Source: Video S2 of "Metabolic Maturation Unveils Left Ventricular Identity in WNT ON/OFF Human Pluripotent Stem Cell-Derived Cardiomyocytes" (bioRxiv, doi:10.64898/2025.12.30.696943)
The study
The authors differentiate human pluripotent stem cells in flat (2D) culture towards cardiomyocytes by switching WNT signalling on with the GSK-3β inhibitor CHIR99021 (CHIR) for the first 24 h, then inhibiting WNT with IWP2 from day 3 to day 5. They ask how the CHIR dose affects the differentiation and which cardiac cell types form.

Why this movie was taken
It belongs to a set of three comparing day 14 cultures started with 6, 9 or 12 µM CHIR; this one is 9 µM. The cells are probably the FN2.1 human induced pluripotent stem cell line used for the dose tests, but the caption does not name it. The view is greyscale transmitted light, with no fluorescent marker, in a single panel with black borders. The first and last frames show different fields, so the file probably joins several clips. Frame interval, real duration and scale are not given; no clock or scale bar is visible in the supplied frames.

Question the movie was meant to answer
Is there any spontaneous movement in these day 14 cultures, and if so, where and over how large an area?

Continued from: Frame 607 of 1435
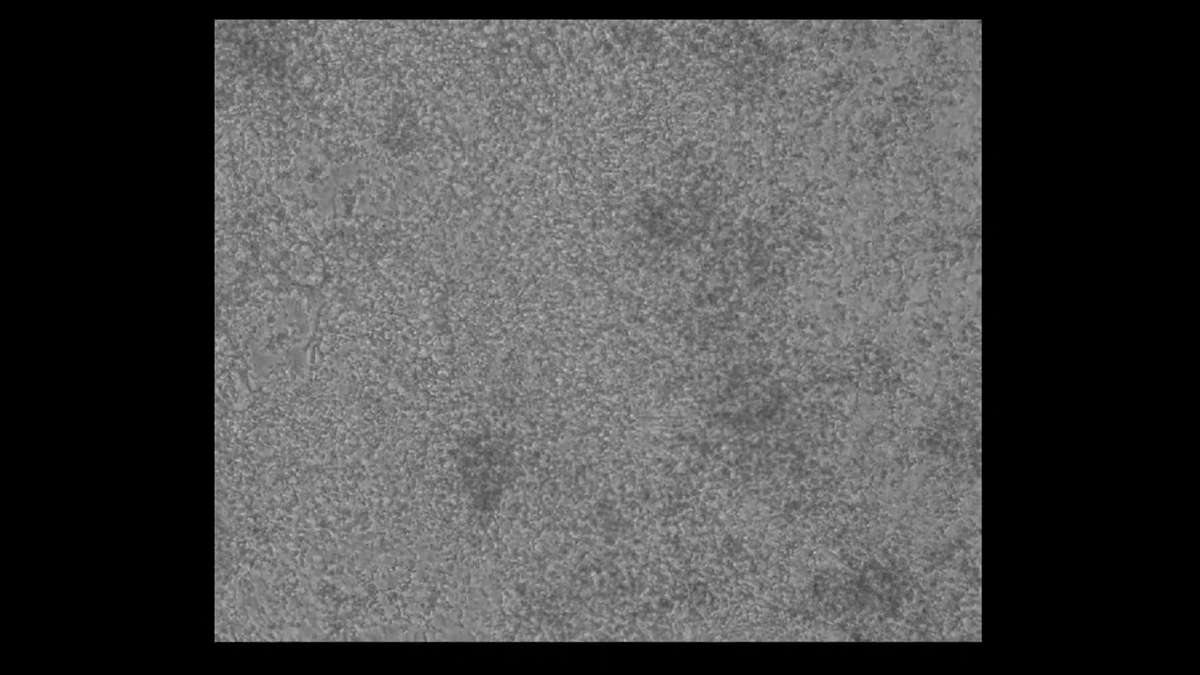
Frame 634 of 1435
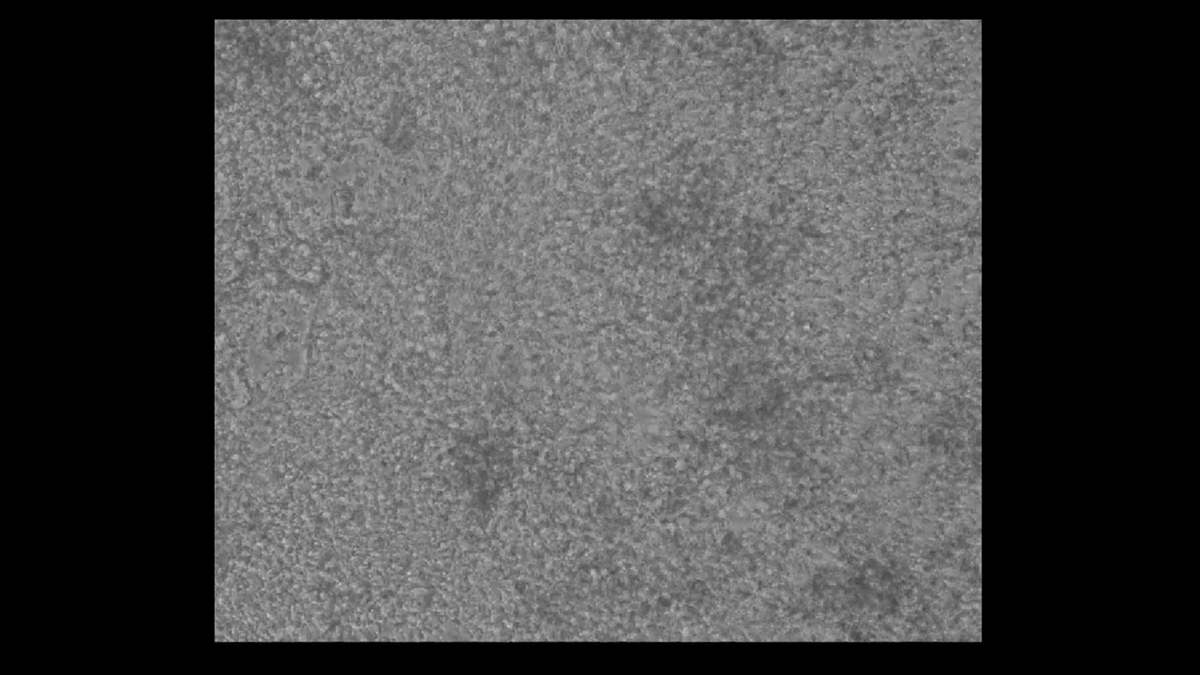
The sheet relaxes from one beat and makes another, a quick movement near the middle of the interval followed by a slower return. The pattern matches the earlier beats in this field: tissue beside the wedge-shaped clump moves most, and the area around the smooth pocket much less. The fast phase takes only about one sampled step while recovery takes several, as expected if shortening follows rapid calcium release and relaxation waits for calcium to be pumped away.

The softening of texture late in the interval is separate. Fine highlights across the sheet coarsen while the recoil is already under way, the ridge beside the pocket loses definition, and the softened look lasts to the end. The recoil keeps its usual pattern through it. A lasting change over moving and nearly still tissue alike fits refocusing rather than contraction. Beating cells therefore have to be recognised by repeated displacement; texture alone misleads here.

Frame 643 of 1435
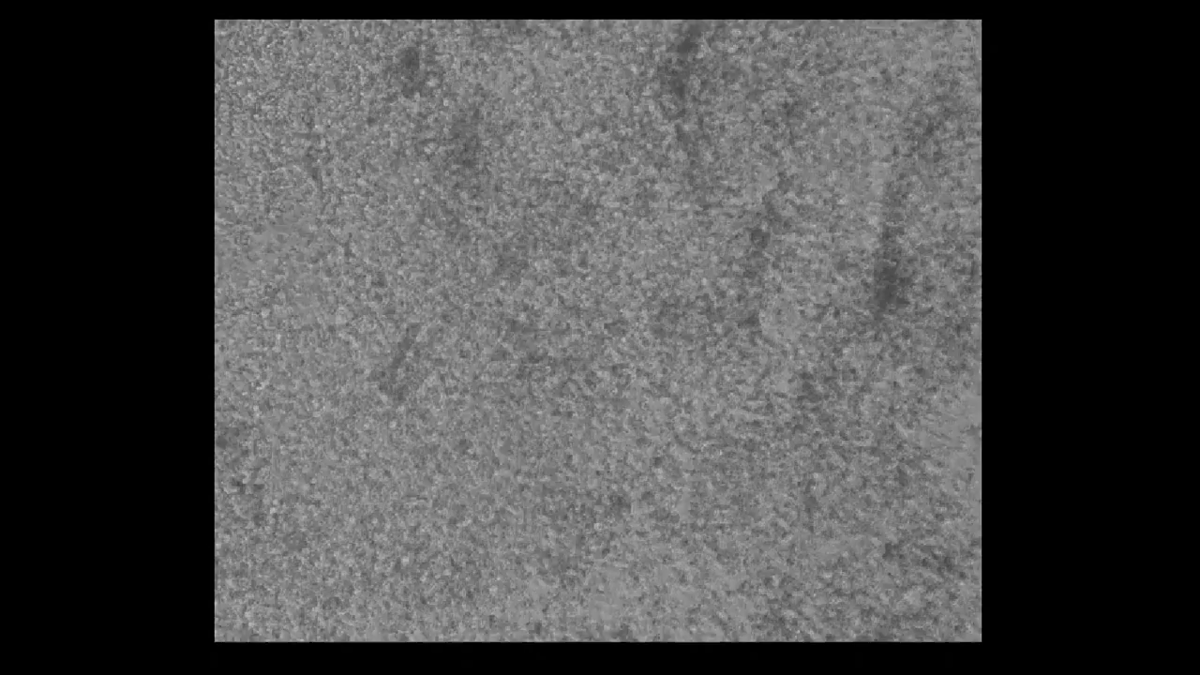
The viewpoint travels to another part of the same sheet, which hides any beat during the move. The wedge-shaped clump and its neighbours shift together with their spacing kept while cells streak along the direction of travel, and the texture sharpens again at the end as the view stops. The softening in the last note came just before this move, which fits refocusing by the person filming.

The tissue now in view is a continuous granular sheet with several narrow, dense ridges, some running roughly parallel. They stay elongated once the streaking fades, so cells have probably stacked or drawn together along lines of tension. Aligned cardiomyocytes could form such ridges, but so could contractile stromal cells. Muscle in them should shorten the ridges or tug the thinner sheet beside them in time with the beat seen elsewhere, which needs a steady view to judge.

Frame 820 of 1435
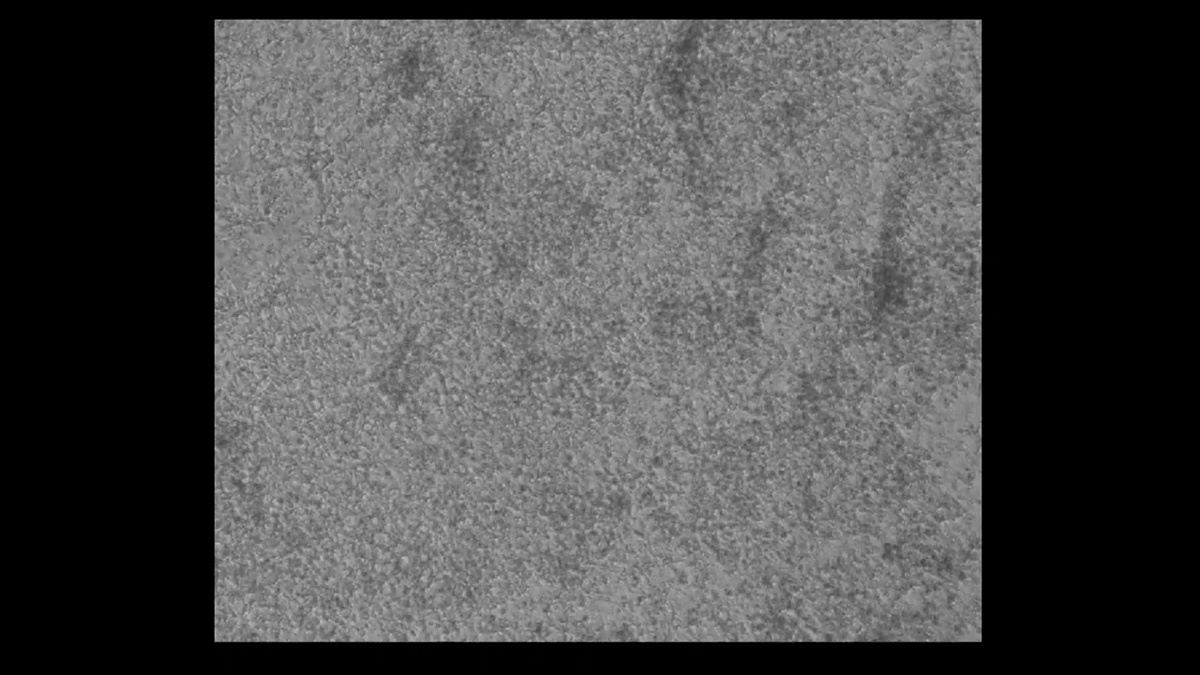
The ridged sheet beats throughout this still view, nine times at about 19 frames per beat. Almost the whole field takes part, typically by more than half a cell spacing. Two areas of the thinner granular sheet away from the ridges move most, by a cell spacing or more, and in the quick phase tissue bunches by a few per cent in one of them. The dense ridges are carried along with smaller excursions and do not stand out as the source.

The ridges are therefore more likely folds or lines of tension within a contracting sheet than separate bundles of muscle, though aligned cardiomyocytes in them remain possible. Because movements across the field stay within a frame or so of one another, excitation probably spreads through coupled cells faster than the movie can follow. In other sheets of stem-cell-derived cardiomyocytes it crosses at about 0.2 m/s (PMC7511828).

Near the middle of the interval bright highlights fade and the surface smooths for about 15 frames, then recover. Beating continues through this, and the change happens once while beats repeat, so it is refocusing rather than a twitch.

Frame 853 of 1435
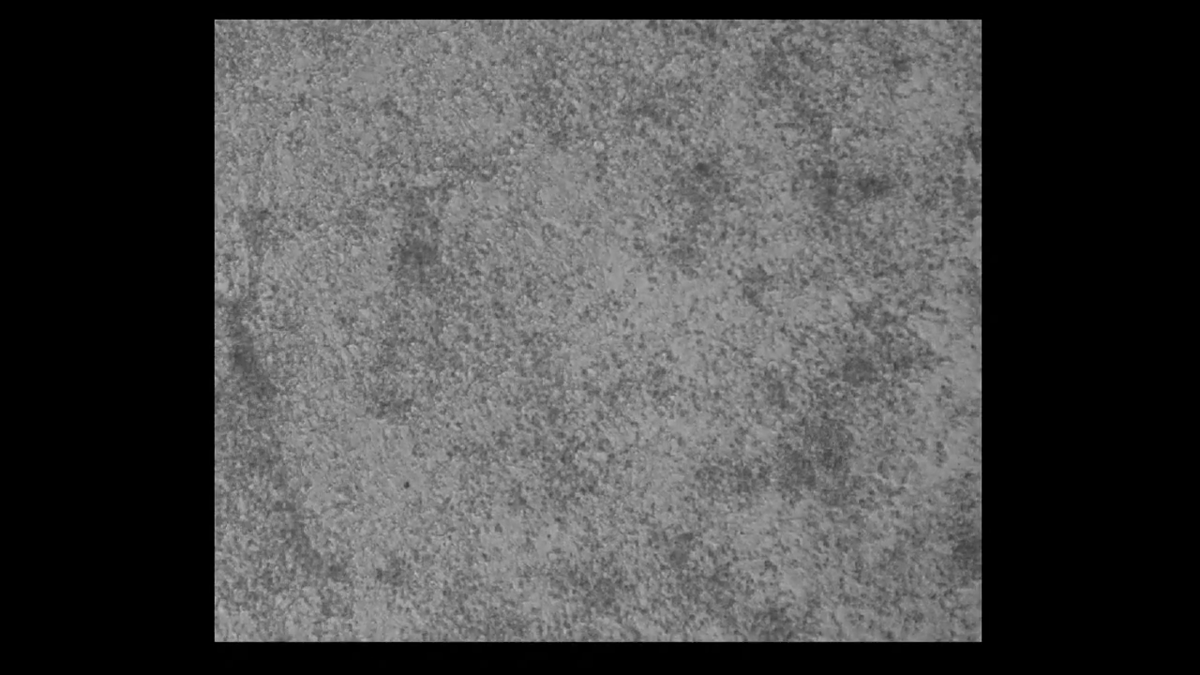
The patchier area beats as soon as the view holds still. The viewpoint first leaves the ridged sheet, and the clumps shift together with their spacing kept, which is travel. Once it stops, cells across the new field make one large, quick movement and recoil within a few frames, unevenly from place to place, with the side toward the long curved band moving most.

Cells here have gathered into irregular clumps and a curved band, separated by smoother, probably thinner areas. Uneven proliferation or tension could produce this pattern whether or not the clumps are cardiac. The beat carries clumps and gaps alike, so the contracting tissue extends well beyond any one clump, or pulls on its surroundings hard enough to move them. Fine texture also sharpens across the field just before the twitch and stays sharp, which fits refocusing. One beat gives no rhythm, but it looks like those in the fields before.

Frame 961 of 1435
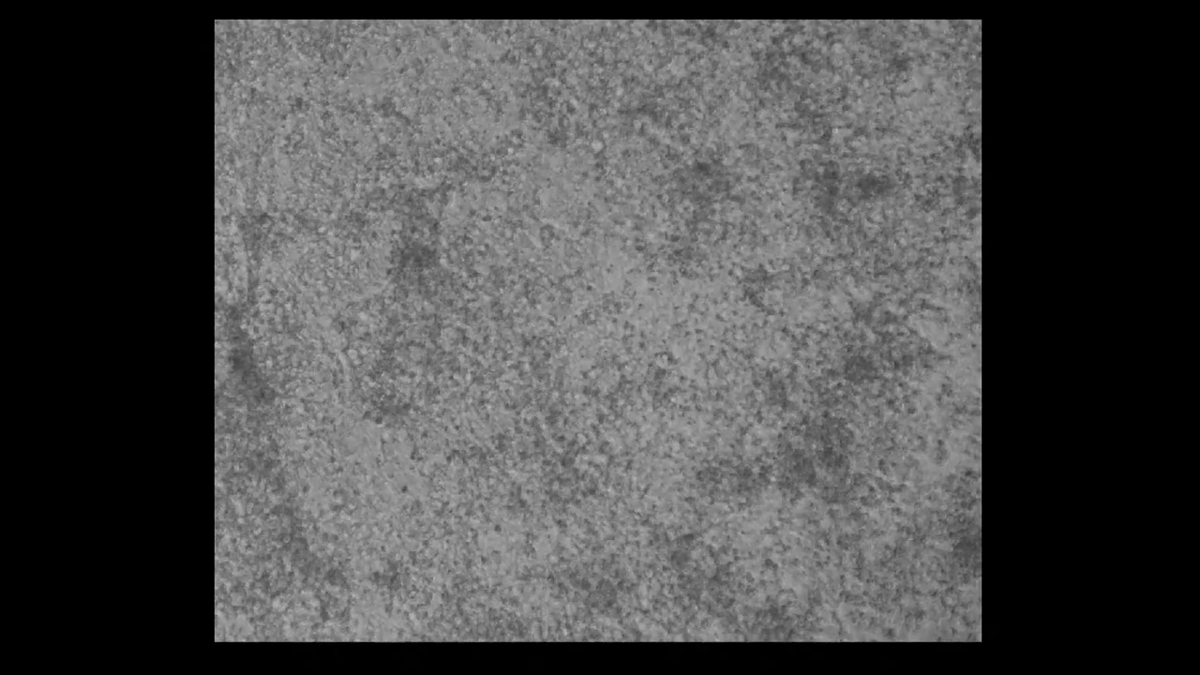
The clumped sheet gives the strongest beating so far: five beats in this still view, about every 19 frames, with every part of the field taking part. Tissue on the side of the curved band moves by one to nearly two cell spacings, while clumps on the opposite side move by less than half as much. During the quick phase, areas of smoother sheet between the clumps bunch by a few per cent while other areas stretch, so the motion contains real local shortening as well as drag.

Cardiomyocytes are probably abundant near the curved band and in the sheet beside it, and their pull is passed on to less active or stiffer tissue farther away. Movements in all parts peak nearly together, as expected when gap junctions carry the excitation quickly, though a tug through connected cells would also arrive almost at once. Clump darkness again does not predict movement.

At the end fine texture softens and coarsens, a small dark speck fades and a pale crease near the band becomes clearer. These changes persist instead of following the beat, so they are refocusing, not muscle buckling the sheet.

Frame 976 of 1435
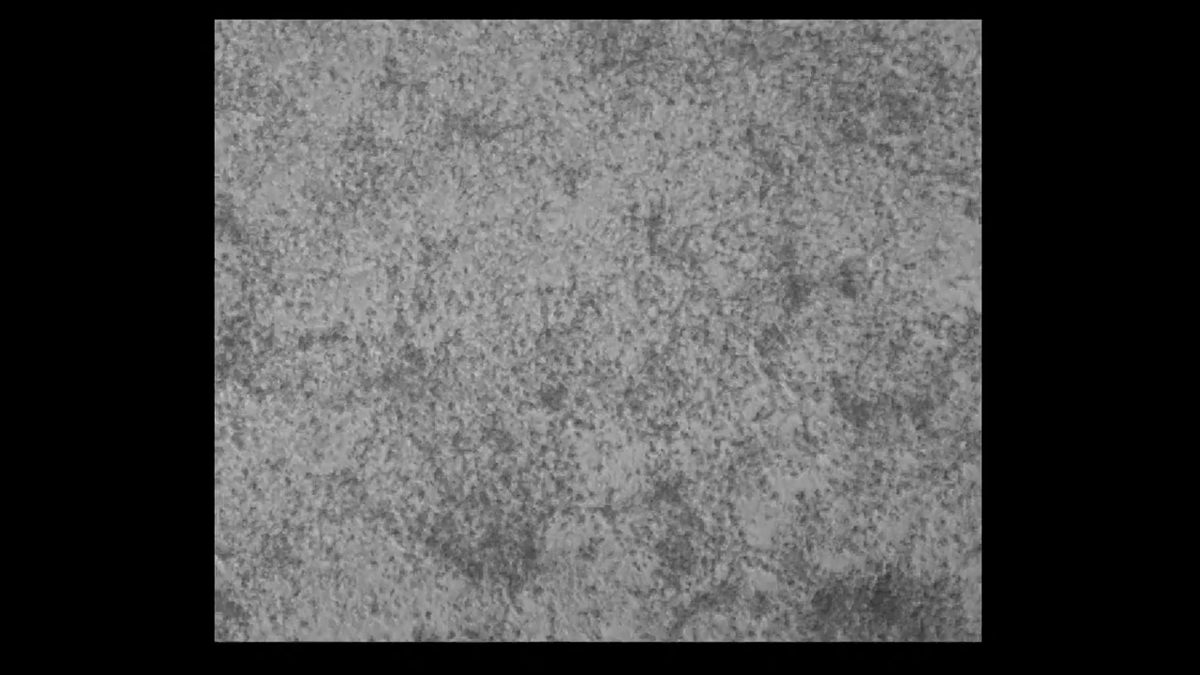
The viewpoint is travelling again, so the strong beat of the last field cannot be followed here. The curved band and neighbouring clumps shift together with their spacing kept while cells streak along the direction of travel.

The view then slows over a compact, dense clump set in thinner, granular sheet. The clump and the end of the curved band creep the same way by about the same amount, so this is residual drift, and the pause is shorter than one beat.

A further move brings in loose, irregular clumps separated by smooth patches, where cells are probably thinner and more spread. The cell layer still looks nearly continuous, so the contact needed for electrical coupling to the beating tissue nearby remains plausible, but whether this area beats must wait for a steady view.

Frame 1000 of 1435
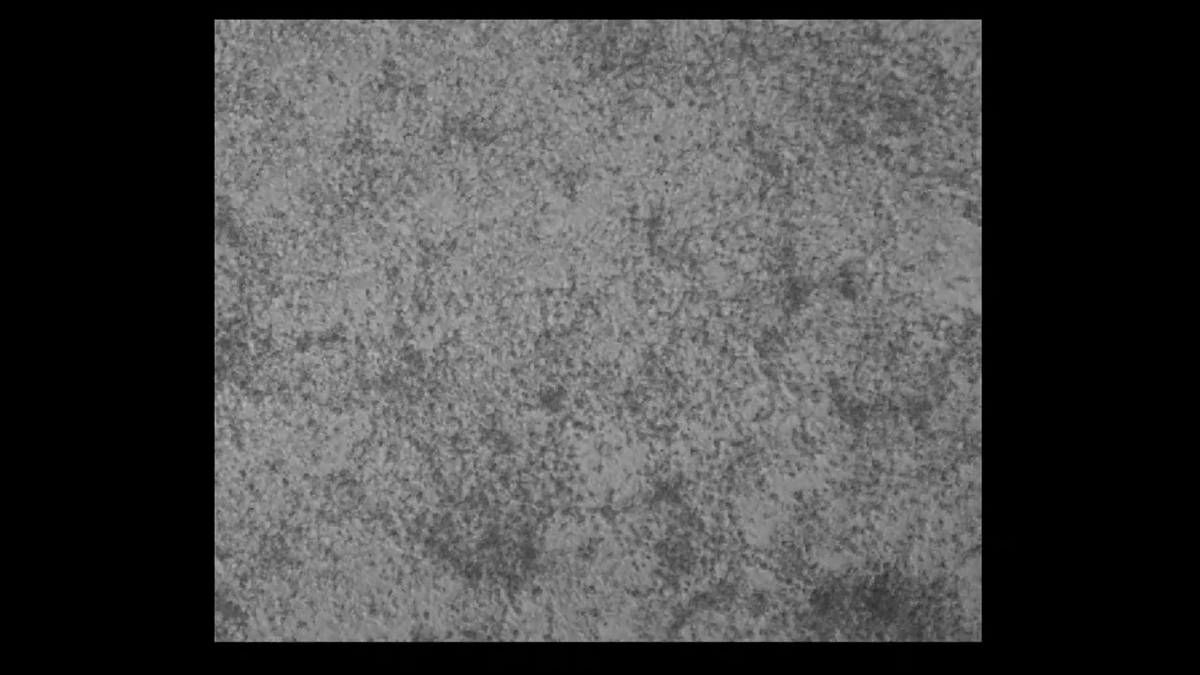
The loosely clumped tissue beats too. In this first steady look cells across the field make a quick movement, recoil more slowly, rest, and move again about 20 frames later. The dense clump at the edge of the field, its paired smaller neighbours and the smooth patches all take part, by small and unequal amounts, so their overall layout is kept. Cardiomyocytes are thus active in or near this area, and the smooth patches are not a break in the pull, whether their cells contract or are only stretched.

At the end the whole layer darkens, clumps and smooth patches alike, just as the second beat begins. The overlap is probably chance: the previous beat brought no such darkening, and contraction would hardly dim thick and thin tissue so evenly. A change in illumination or exposure explains it better.

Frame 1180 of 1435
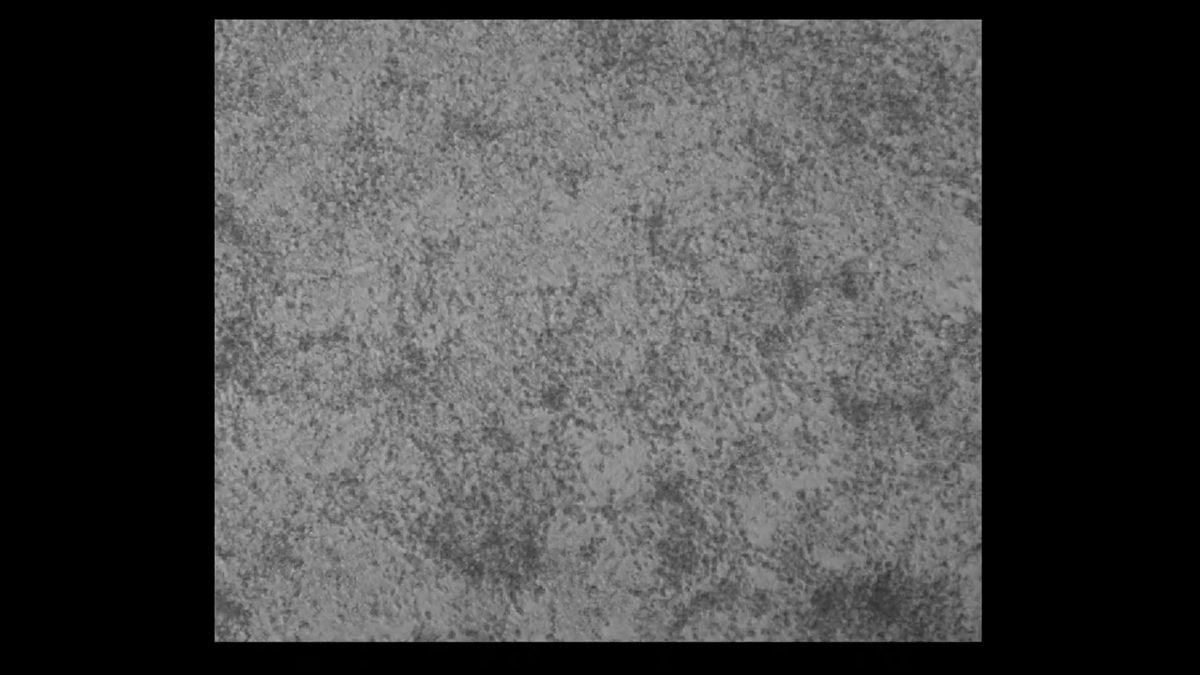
The loosely clumped tissue keeps a steady beat over this long still view, nine beats at about 19 frames each. Every part of the field moves, typically by about half a cell spacing. The area away from the dense clump moves most, by about one cell spacing, and the side with the paired smaller clumps moves less. In the quick phase, tissue near the dense clump bunches by a few per cent, so muscle is probably shortening there although its total excursion is modest.

The rhythm barely changes from beat to beat, as expected when one pacemaker site leads and gap junctions pass its signal on. Cells at the two sides do not follow identical time courses, which could reflect elastic drag between active and passive tissue as much as delayed excitation.

Early in the interval cell outlines soften briefly and then sharpen and stay sharp; this does not recur with the beat, so it is refocusing. With sharper outlines, the clumps resolve into crowded, dark, rounded cells that thin out toward the smooth patches. Darkness therefore probably reflects packing or stacking, which does not by itself make the clumps cardiac.

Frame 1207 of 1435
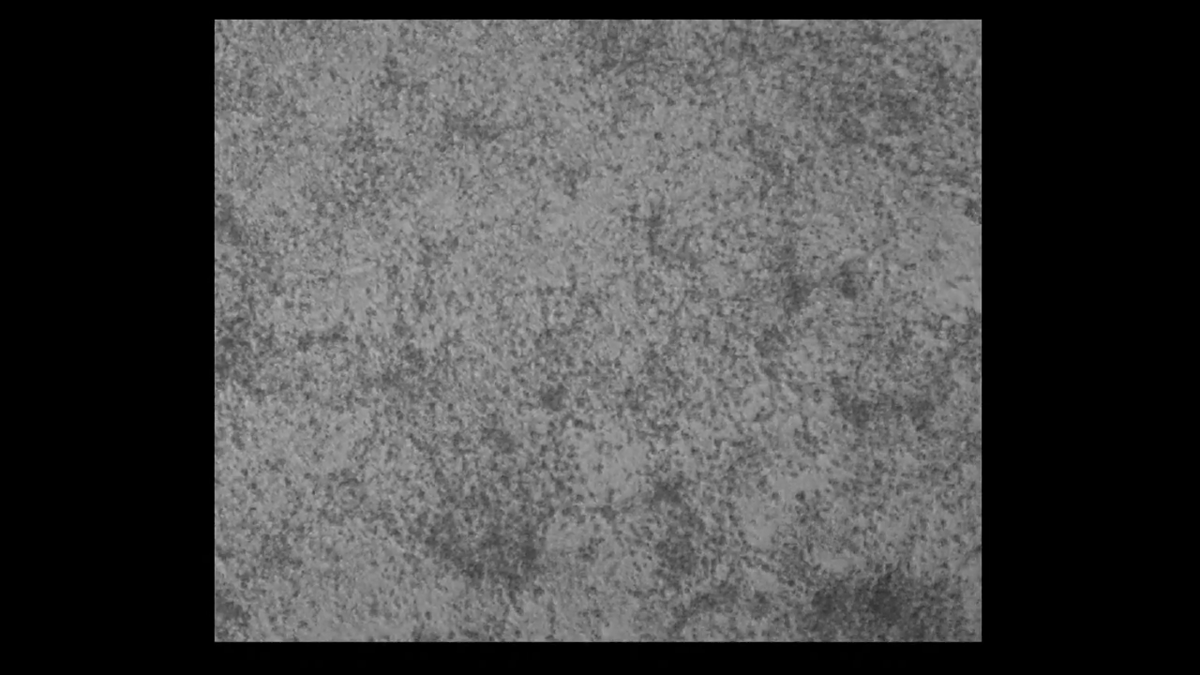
The loosely clumped tissue makes one more beat, near the middle of this short interval, with the recoil following over several frames. The pattern and timing continue the earlier series. The dense clump, the paired smaller clumps and the smooth patches return to their resting places afterwards, so each twitch is elastic and leaves no lasting rearrangement. That reversibility is what calcium-driven shortening against a firm attachment should give, and it argues against slow stromal pulling, which would not spring back so fast.

At the end fine cell texture softens slightly and a pale streak among the thinner cells fades. The movement is small by then, so refocusing or compression is the likelier reason.

